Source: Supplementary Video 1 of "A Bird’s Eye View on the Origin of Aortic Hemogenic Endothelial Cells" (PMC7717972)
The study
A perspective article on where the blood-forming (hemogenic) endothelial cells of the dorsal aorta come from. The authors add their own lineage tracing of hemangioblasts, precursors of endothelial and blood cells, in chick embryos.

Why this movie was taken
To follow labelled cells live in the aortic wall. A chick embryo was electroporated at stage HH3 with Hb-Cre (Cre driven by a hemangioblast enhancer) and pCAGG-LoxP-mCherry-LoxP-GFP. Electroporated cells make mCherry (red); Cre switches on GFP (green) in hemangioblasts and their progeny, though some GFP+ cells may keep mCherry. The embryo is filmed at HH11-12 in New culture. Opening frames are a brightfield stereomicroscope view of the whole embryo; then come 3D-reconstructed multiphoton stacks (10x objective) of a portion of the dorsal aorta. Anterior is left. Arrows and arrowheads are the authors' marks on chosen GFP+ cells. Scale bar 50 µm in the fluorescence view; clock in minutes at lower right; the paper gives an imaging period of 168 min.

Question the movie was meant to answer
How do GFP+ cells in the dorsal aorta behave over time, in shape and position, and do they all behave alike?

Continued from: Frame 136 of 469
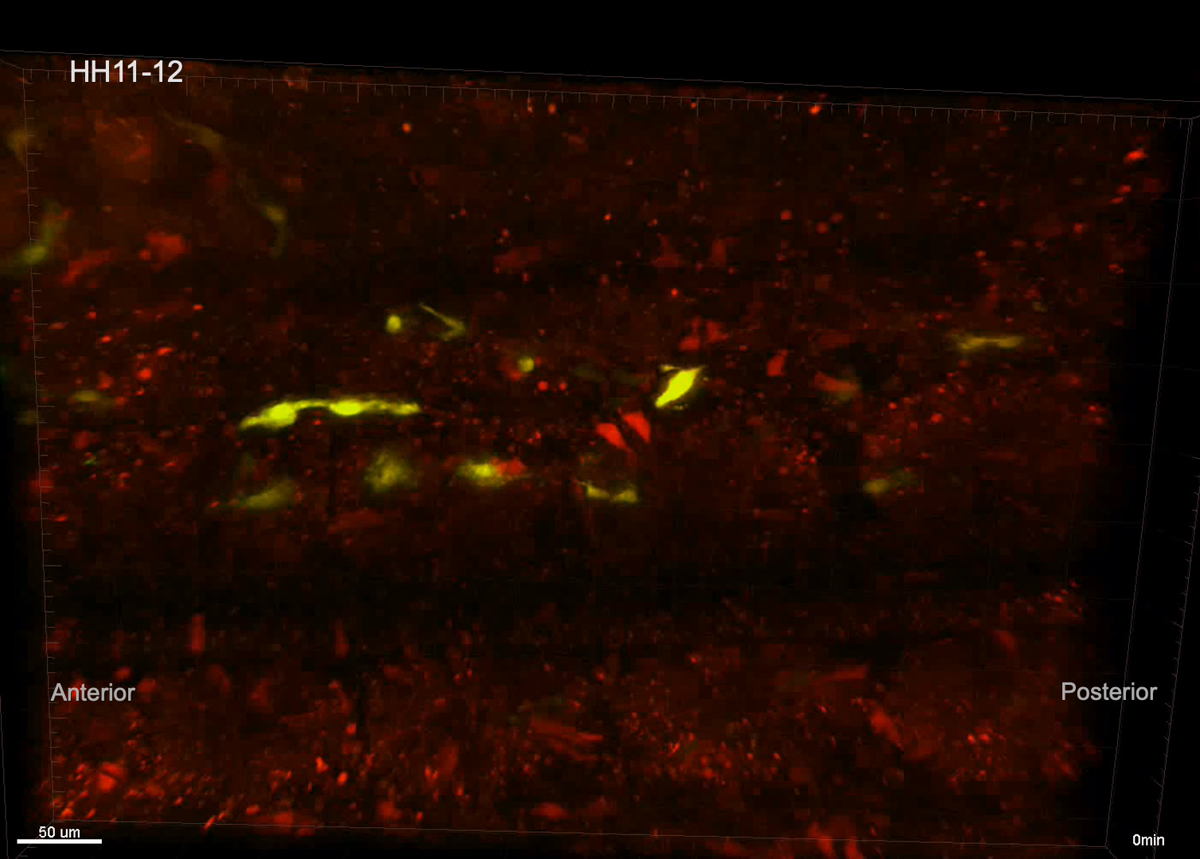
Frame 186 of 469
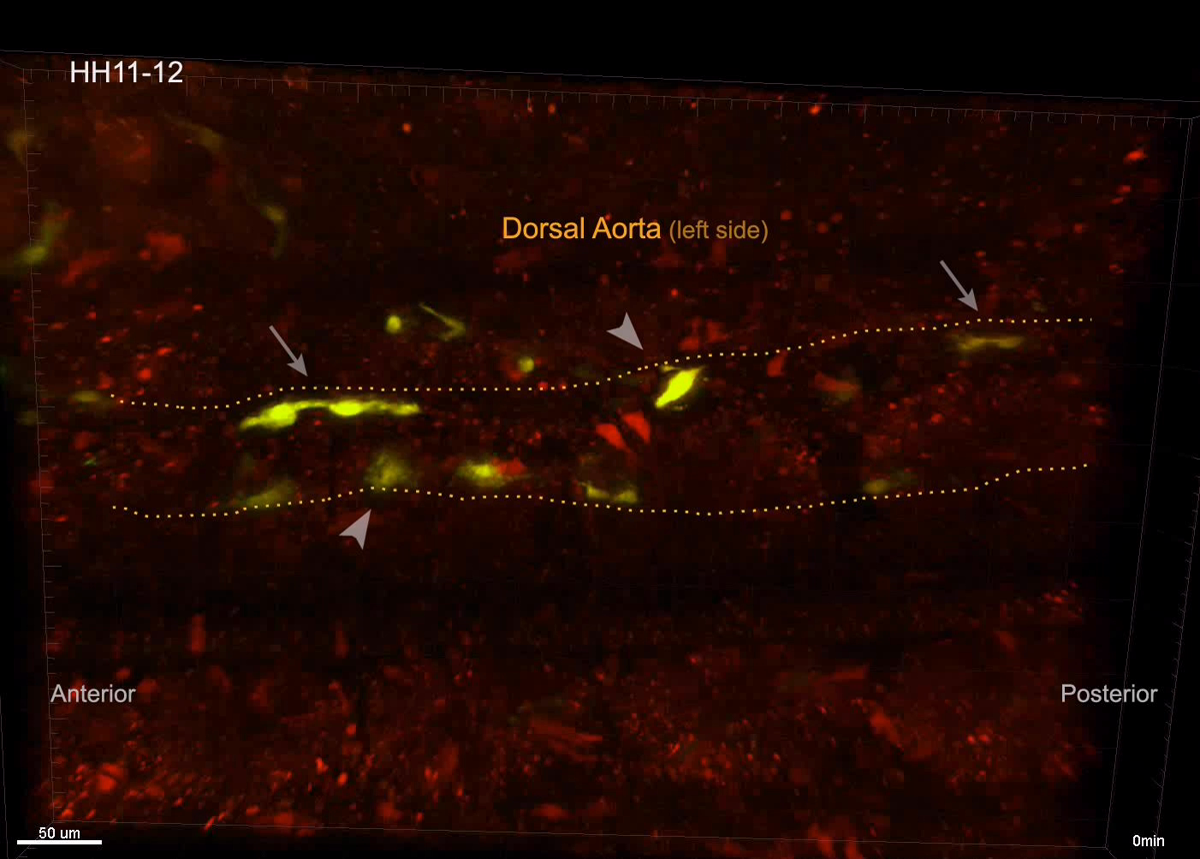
The cells have not changed, as the clock still reads 0 min, but the authors' outline now assigns them to the left dorsal aorta. The long strand, the spindle-shaped cell and the faint medial row fall inside it, supporting opposite sides of one vessel. The small rounded and bent GFP+ cells lie outside, so hemangioblast descendants also occupy tissue lateral to the aorta. With anterior to the left, the left aorta's position relative to the midline fits a ventral view, as I had supposed.

The outlined vessel is about 70 µm wide anteriorly and 90 µm farther back, so my 40 µm row spacing underestimated its width. A broader posterior vessel could be less consolidated, although the tilted 3D view may contribute.

Arrows mark lengthwise flattened cells on the lateral side; arrowheads mark the oblique spindle and a broader, diffuse medial cell. This probably sets up a comparison of settled endothelium with cells still changing shape or position. Several mCherry-only cells also project within the outline, but their depth is unresolved, so they may not be endothelial.

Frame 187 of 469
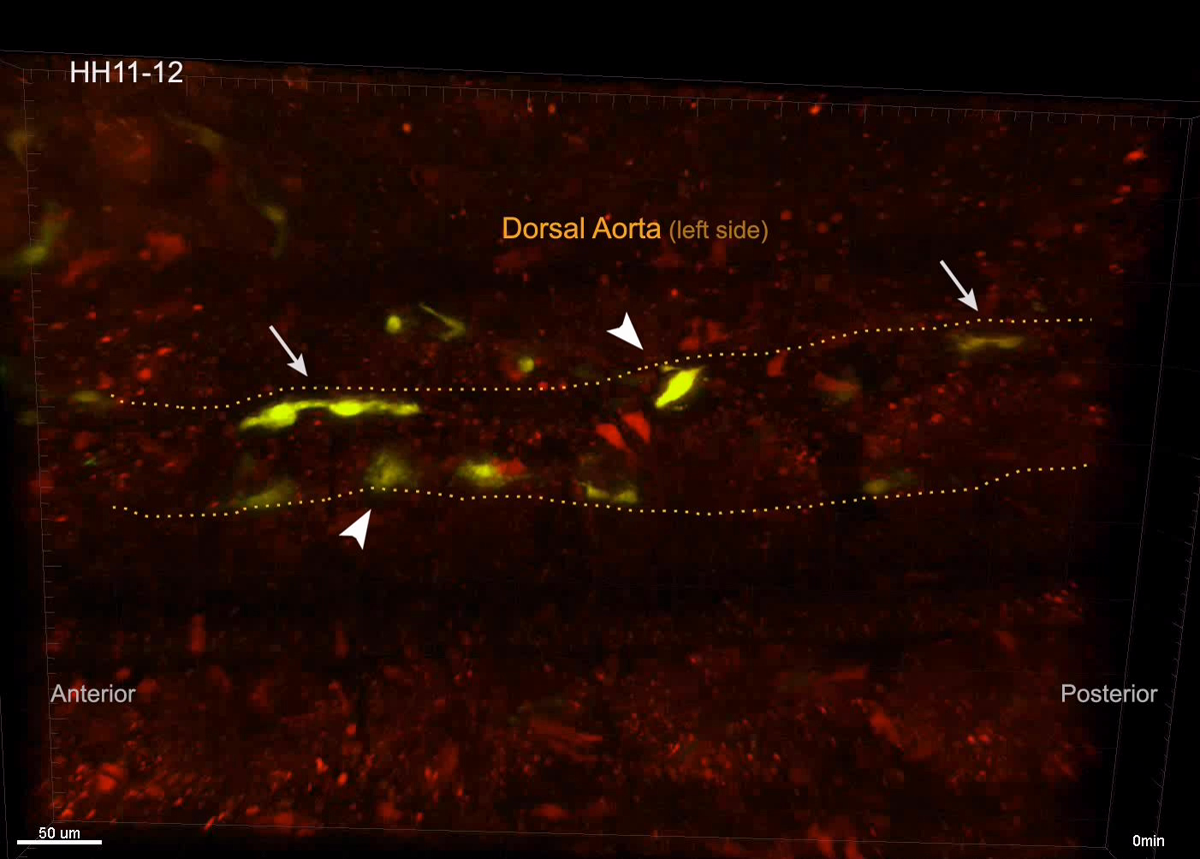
The aortic cells have not changed: the clock still reads 0 min, every GFP+ cell keeps its shape and place, and only the authors' marks have become fully opaque. This is therefore still the baseline for the time course.

The chosen cells do make the coming comparison clearer. The two cells or groups marked by arrows lie far apart along the vessel, yet both are drawn out parallel to its lateral edge. The two marked by arrowheads lie on opposite sides of the aorta, and neither is aligned in that way. If each pair later behaves alike, neither position along the head-to-tail gradient nor side of the vessel would explain it easily, and the cell's own state, such as how firmly it is built into the wall, would be the better guess. A still cannot show which cells are motile.

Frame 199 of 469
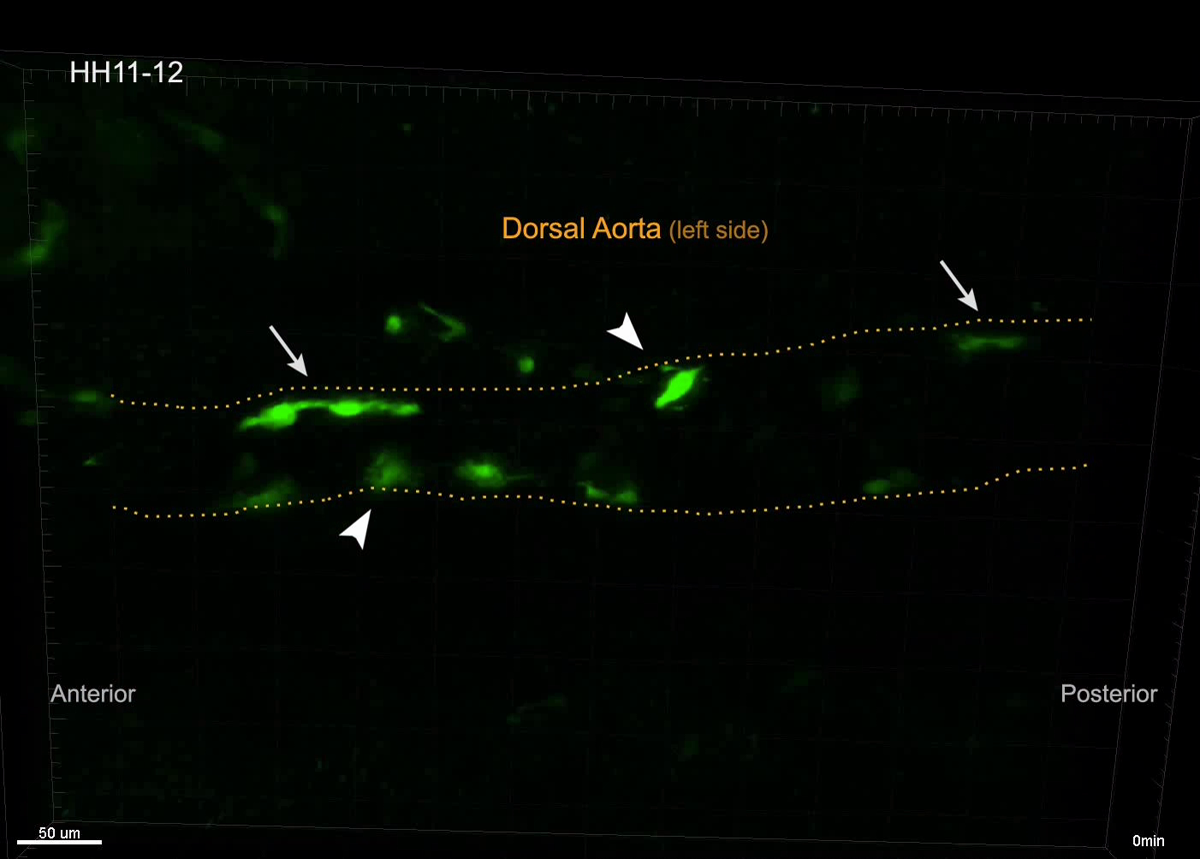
The cells have not changed: the clock still reads 0 min, and the mCherry view has been removed, not lost by the cells. GFP alone shows how selective Cre switching was. Hemangioblast descendants are concentrated in the left aorta and in the tissue lateral to it. Just medial to the vessel, the axial midline carried little of either label, but across it, where the right aorta would be expected, mCherry+ cells were about as plentiful as on the left and GFP shows only traces barely above background. Those mCherry+ cells suggest that poor electroporation alone does not explain the one-sidedness, although Cre plasmid delivery and the depth of the right aorta remain untested. The compact mCherry+ cells in mid-vessel, next to the spindle, show no clear GFP, so they either lie outside the lineage or escaped recombination.

A faint GFP+ cell is now clearer inside the posterior aorta, between the spindle and the posterior arrowed cell. Its dimness need not mean weak enhancer use: depth, reporter plasmid copies per cell and plasmid dilution by division would all affect GFP brightness.

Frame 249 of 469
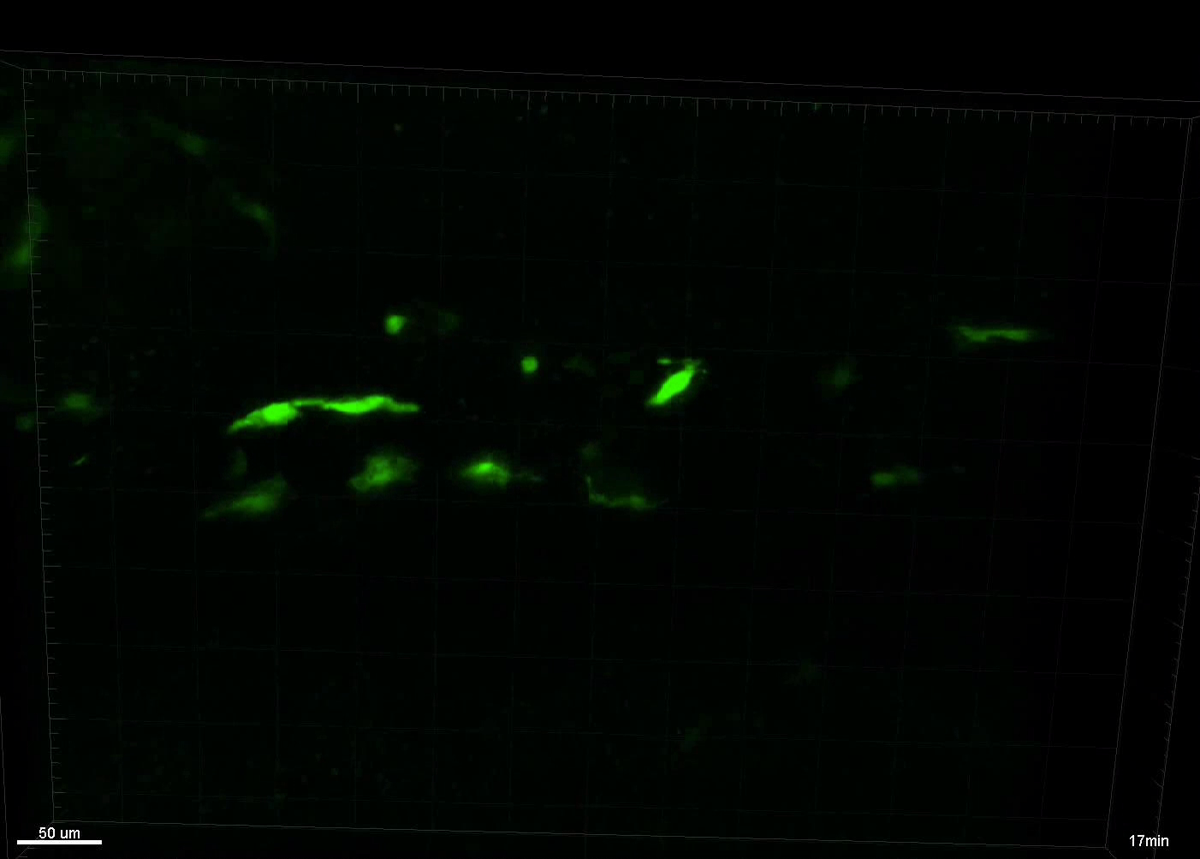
The aortic cells are already reshaping at 17 min, mostly by drawing out along the vessel. The long anterior strand extends its front end by several micrometres, and its posterior cell body lengthens backward while the rear tip holds, so cytoplasm or the nucleus is probably shifting within or between joined cells. The diffuse medial arrowheaded cell lengthens most, from about 24 to 33 µm, whereas the posterior arrowed cell lengthens only slightly as it shifts a few micrometres backward. This fits endothelial spreading through cytoskeletal and junctional remodelling. Passive stretching may contribute, since several anterior cells shift slightly forward and posterior ones slightly backward, as elongating tissue would do.

The arrowed and arrowheaded cells do not yet separate cleanly. The spindle stays oblique and nearly in place, keeping a fine process at its lateral tip, while the medial arrowheaded cell also spreads slightly, which suggests active protrusion. Outside the aorta, the small rounded cells barely move, but the bent cell fades almost completely, too quickly for normal GFP turnover; moving in depth or losing integrity is likelier.

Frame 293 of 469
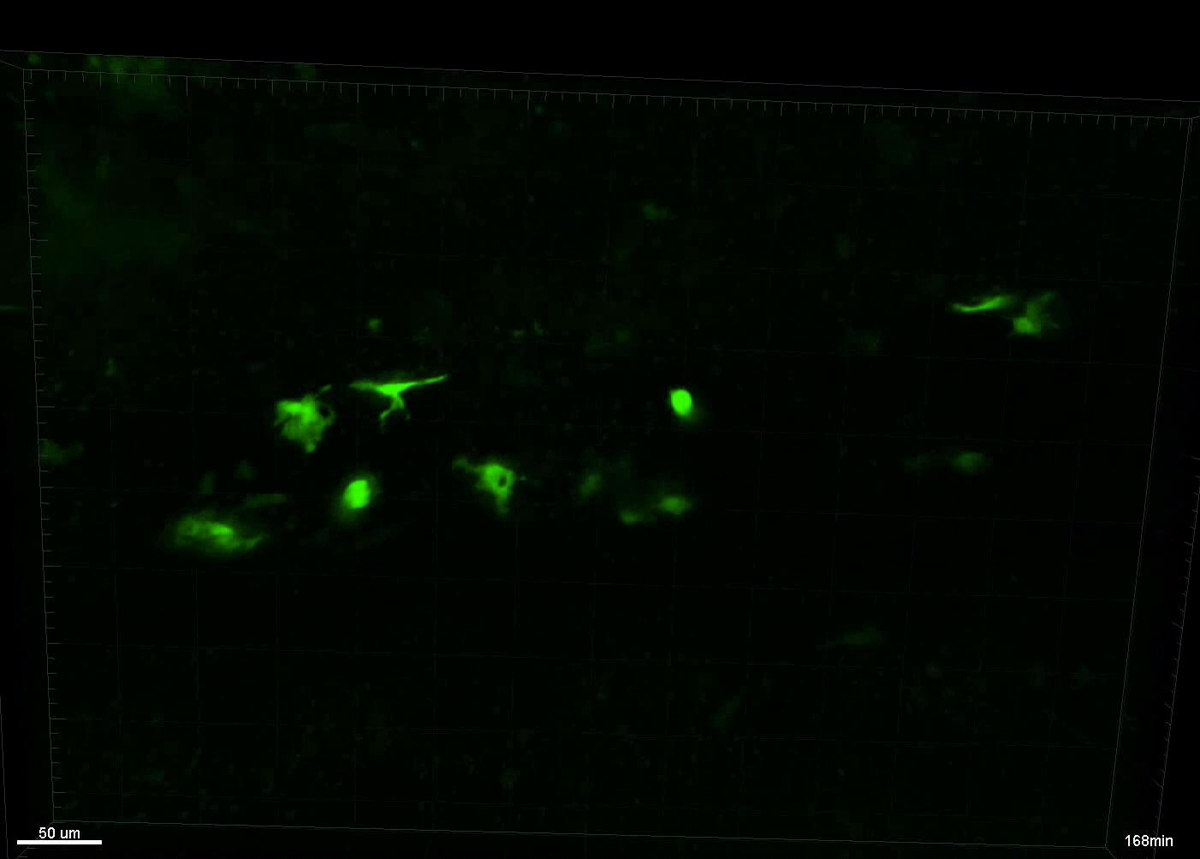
The GFP+ cells of the aorta now part ways. Both arrowheaded cells round up. The spindle turns slightly more crosswise until 69 min, collapses to a compact, knobbly body by 75 and is a smooth sphere by about 103, leaving a thin process at its lateral side that fades later. The diffuse medial cell spreads and protrudes until 69 min, then draws in more gradually and is round by 100. Both stay round to 168 min without dividing or breaking up, which makes mitosis or death less likely but not excluded. Probably they loosened their adhesions and contracted their cortex. This resembles endothelial-to-hematopoietic transition, but no release is seen, and in other chick work aortic clusters begin only around HH14-15 (PMC5400512).

The anterior strand separates into two cells by 44 min, so the lengthwise stretching I stressed at 17 min was transient. The front one becomes ruffled; the rear one shortens to a wedge at 62-93 min, then draws out along the vessel again and sends branches medially. The posterior arrowed cell curls, then ends as two lobes or cells. These cells end spread and irregular, as does an unmarked medial cell that ends around a dark hole, perhaps a vacuole or an encircled space.

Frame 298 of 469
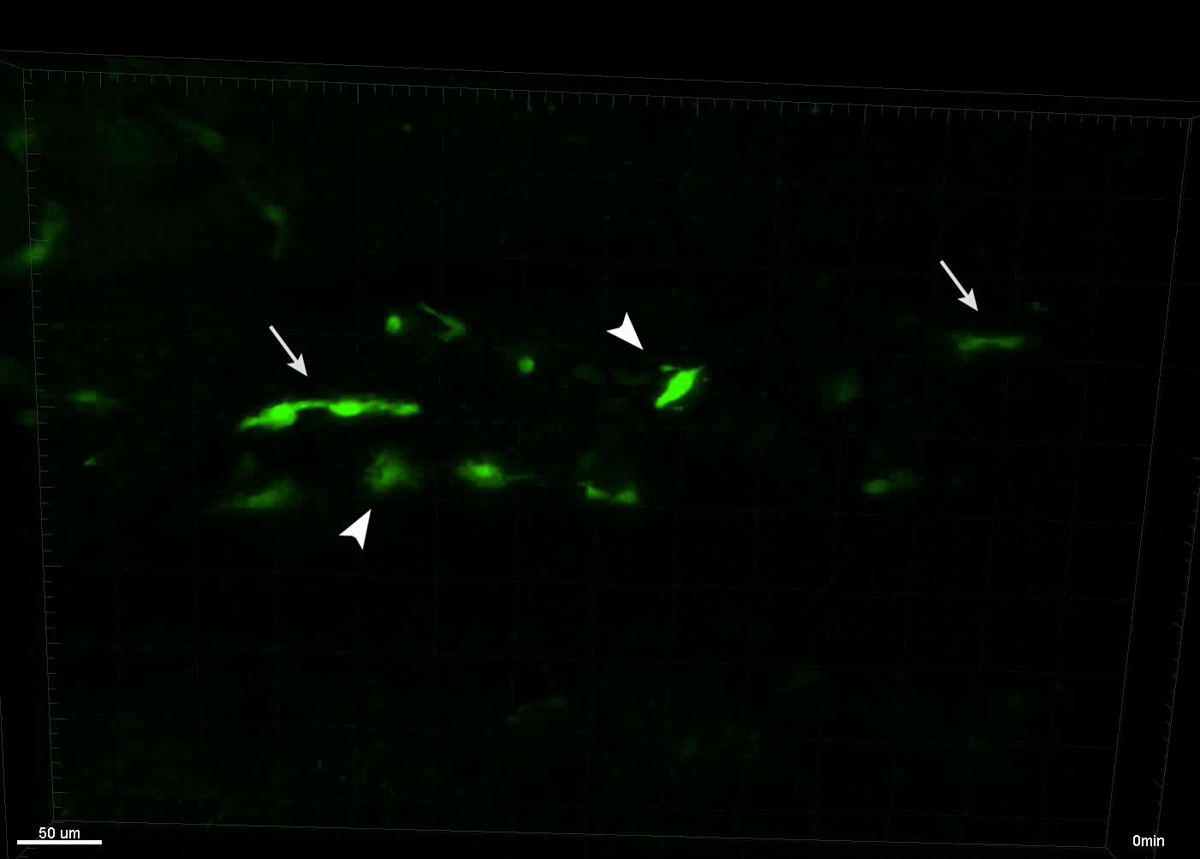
The cells have not reverted: the clock returns to 0 min because the recording starts again, so the strand and spindle are the earlier states of the cells just seen at 168 min. Comparing start and end directly, the spindle's rounding is a change of shape nearly in place, as its centre shifts only about 10 µm.

The comparison also suggests that cells were carried apart along the vessel. If I match the cells correctly, the medial row lengthens by about a fifth, its front cell moving forward and its rear cell backward. The marked lateral cells alone show little of this, partly because the two strand cells moved relative to each other as they separated. But an unmarked GFP+ cell at the anterior end of the lateral edge moved about 25 µm forward in the first 80 minutes, before becoming hard to follow, so forward carriage was not confined to the medial side. Stretching with the elongating tissue is a plausible common cause. The medial arrowheaded cell shifts about 20 µm in step with its neighbours, so passive carriage explains its displacement better than migration, but would not by itself explain its rounding.

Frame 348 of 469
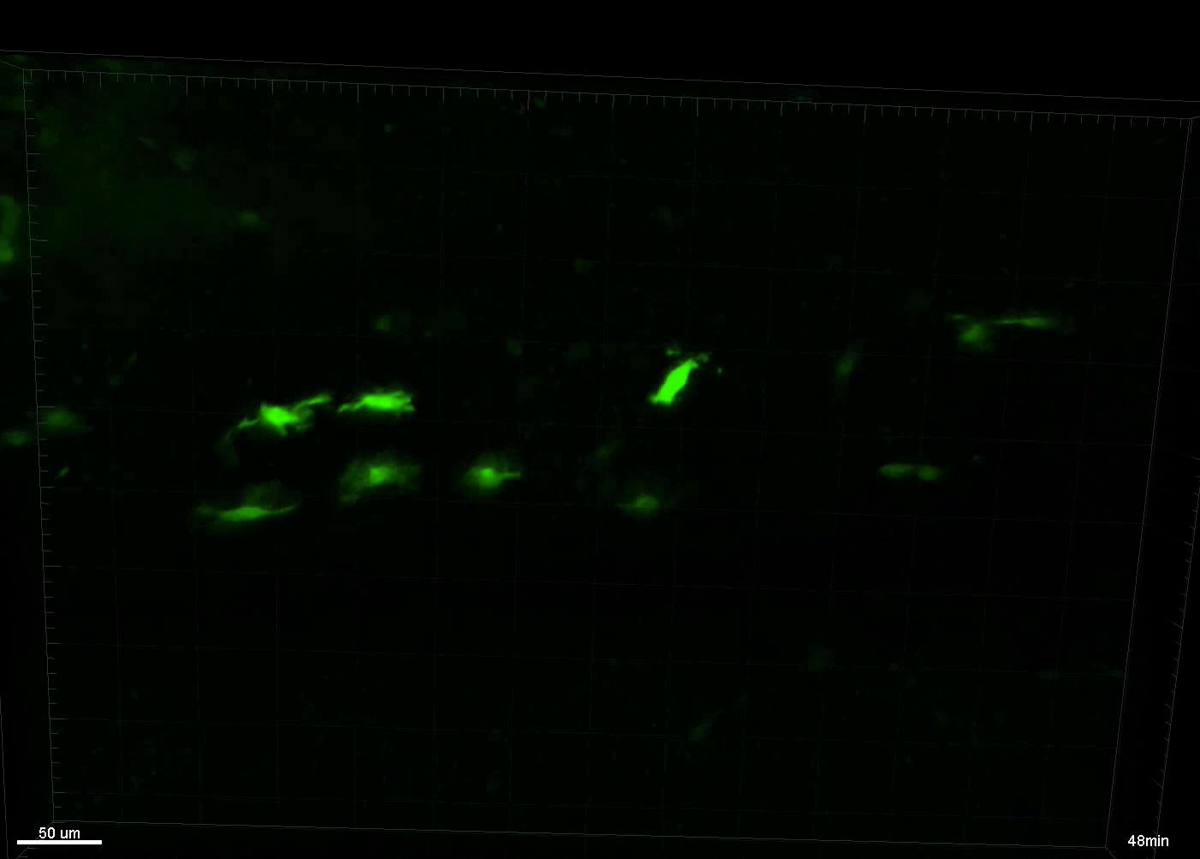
The replay fixes the order: the lateral endothelial cells separate before the arrowheaded cells round up. The strand is still continuous at 20 min, thins at its middle from about 27 and opens a gap at 44, so that at 48 min it is two cells with tapered, ragged ends a few micrometres apart. The rear cell body has slid about 20 µm backward while its rear tip held, so the cell has shortened toward that end, probably by retracting the process that met its neighbour. An unlabelled cell or very thin cytoplasm could still bridge the gap.

The posterior arrowed cell lengthens to about 60 µm and gains a side lobe. The spindle thickens but stays oblique, and the diffuse medial cell spreads, so neither has yet rounded.

Lateral to the aorta, the two small rounded cells stay bright until just over half an hour, then drop abruptly, one by 38 min and the other by 44, each leaving a faint trace in nearly the same place, while the anterior curved strand dims gradually. Such regional fading favours a depth shift of the lateral tissue over separate cell deaths, though death of the rounded cells remains possible.

